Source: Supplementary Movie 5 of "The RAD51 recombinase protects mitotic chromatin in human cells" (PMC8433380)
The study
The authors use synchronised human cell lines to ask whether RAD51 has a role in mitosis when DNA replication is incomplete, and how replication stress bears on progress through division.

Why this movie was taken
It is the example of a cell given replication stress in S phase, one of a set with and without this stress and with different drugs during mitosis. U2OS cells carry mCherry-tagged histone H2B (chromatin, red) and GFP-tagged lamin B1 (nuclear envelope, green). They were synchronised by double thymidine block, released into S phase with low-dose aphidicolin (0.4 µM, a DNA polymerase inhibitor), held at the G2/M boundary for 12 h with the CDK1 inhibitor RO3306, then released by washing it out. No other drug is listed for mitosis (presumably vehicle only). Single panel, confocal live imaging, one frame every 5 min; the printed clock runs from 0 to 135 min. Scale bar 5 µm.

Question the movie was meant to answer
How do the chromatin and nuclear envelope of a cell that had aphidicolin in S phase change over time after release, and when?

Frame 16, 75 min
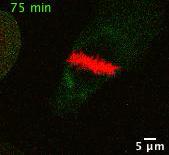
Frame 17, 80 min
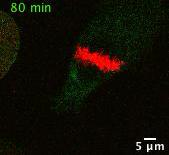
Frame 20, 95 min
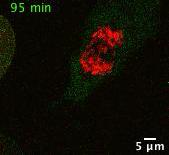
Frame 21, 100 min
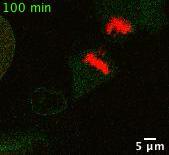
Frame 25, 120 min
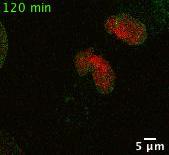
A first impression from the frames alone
Side threads and a dim central H2B body during anaphase, with the body ending beside the nearer set. At 95 min H2B threads join the two masses along both sides and a clump dimmer than the masses lies between them. At 100 min a dim body sits just off the midzone face of the nearer set, and at 105 min only a small bump remains there. It may be a lagging chromosome, an acentric fragment or the retracting end of a bridge. Replication stress is known to cause such structures, but trailing arms in ordinary anaphase can look similar, and one section cannot separate them.

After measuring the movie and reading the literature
Brief lagging chromatin in one stressed cell's anaphase
In one cell whose DNA copying had been slowed by a drug, a small piece of chromatin was seen between the two separating chromosome sets in two pictures 5 minutes apart and then no longer as a separate body; where it went is not known.

What could not be tested comes first. There is no centromere or bridge-protein label, no z-stack, no faster imaging and no second cell with aphidicolin in S phase alone. The nature, fate and cause of the object are therefore inferences from one cell. One test also went against the reader and against my first draft: the bump at 105 min, taken as the body joining the nearer set, is not specific. That frame has 27 shoulder pixels facing the midzone and 28 elsewhere, and the no-aphidicolin cell of Movie 6 has 34 and 27 facing the midzone at similar stages.

The pixels otherwise support the description. In the first anaphase frame (95 min) the H2B masses are 13 µm apart, with a thread on the left, a weaker one on the right, and a central clump at 0.58 of mass level. At 100 min the sets are 18 µm apart and a body at 0.26 of mass level is separated from the nearer plate by a dip. It lies about 2 µm from the earlier clump, so it hardly moved while the sets did. It is not seen as a separate peak in the next three frames.

The other movies help only a little. Bridges or detached bodies appear in 3 of 3 other stressed cells (Movies 7, 9, 11), but each had a second drug; none appears in 2 of 2 unstressed cells (4, 6). The exact form appears in 0 of 5. Side threads occur in unstressed Movie 6, and Movie 4 does not resolve that stage. A faint between-set spot in Movie 4, at 0.11, looks like compression.

I favour lagging chromatin near the midzone (about 50%), over a trailing arm cut by the section (25%) and a retracting bridge end (20%). Joining the nearer set and leaving the plane are both open.

The paper covers the class. Its text says that low-dose aphidicolin increases lagging chromosomes and bridges; Supplementary Fig. 6h plots about 65% aberrant mitoses against 19%, and 6i shows similar threads and bodies. Supplementary Fig. 6d prints this cell with only envelope breakdown and anaphase onset marked. With 19% aberrant even untreated, this one cell cannot be put down to the drug. Elsewhere, lagging DNA after aphidicolin mostly ends in micronuclei in RPE1, and most lagging kinetochores in unperturbed cells recover. What is left as new is one unmarked aberration in a timing example: real, but ordinary.

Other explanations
Exclusive with the lead (50%); about 3% left for anything else.
1. Long trailing arm cut by the optical section, about 25%. For: Movie 6 (no aphidicolin) has side threads at 35 min, gone at 40 min; a curved arm can leave and re-enter a plane. Against: body still separate at 17.9 µm separation, when Movies 4 and 6 at 14-15 µm have none between the sets above 0.11.
2. Retracting end of a resolved bridge, about 20%. For: chromatin along the whole axis in frame 20; clear bridges in Movies 7, 9 and 11; a faint 14 px patch at 0.18 beside the far set in frame 21 could be the other stub. Against: the gap falls to 0.014 of mass level in frame 21, against 0.086 in Movie 11 frame 5.
3. Noise, compression or bleed-through, about 2%. For: block-edge spots of 0.11 do occur, in Movie 4 frame 9 and here in frame 23. Against: 0.26-0.58 in two frames, no green partner.
Fate rival, within the lead: a fragment leaving the plane rather than joining a set; not excluded by any test run.

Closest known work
Nearest: PMC8433380 itself (passages, figures and supplement opened): same line, drug and schedule, same class of aberration counted and illustrated. Left as new: only that this printed example cell carries one, unmarked, for two frames.
PMC6687892 (passages opened): 200-400 nM aphidicolin in RPE1 raises lagging DNA from <1% to 4.5% and 10.7%; about half put down to whole chromosomes; 80-90% of it ended in micronuclei. Same kind of event; other line and schedule. Its usual fate counts against assuming that our piece rejoined a nucleus.
PMC8629432 (passages opened): lazy kinetochores without replication stress, 93% transient in DMSO controls. Same transient lag; kinetochores labelled, no aphidicolin.
PMC2851613 (passages opened): HeLa H2B-GFP in hydroxyurea; lagging chromatids and bridges giving micronuclei. Same class; other drug, followed to micronuclei.

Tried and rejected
Midzone intensity as a single number: at early frames it includes ordinary arms, and in Movie 4 frame 7 the scale bar entered the clustering (discarded). Large midzone values in Movie 4 (0.38-0.97) arise from nuclei lying close together.
Threshold detector: would not have split the frame-21 body from the plate, so it is weak as evidence that nothing remained.
Shoulder as proof of merger: rejected after a check, since similar shoulders occur elsewhere on the sets and in Movie 6.
Movie 4 frame 9 spot: found by two detectors; at high gain it lies among compression-block marks, so read as artefact, not lagging DNA.
Movie 7 stepped through from 150 to 245 min: gross missegregation with a bridge; not quantified. In Movie 9 frame 25 the sets were not yet separable, so its numbers there were not used.

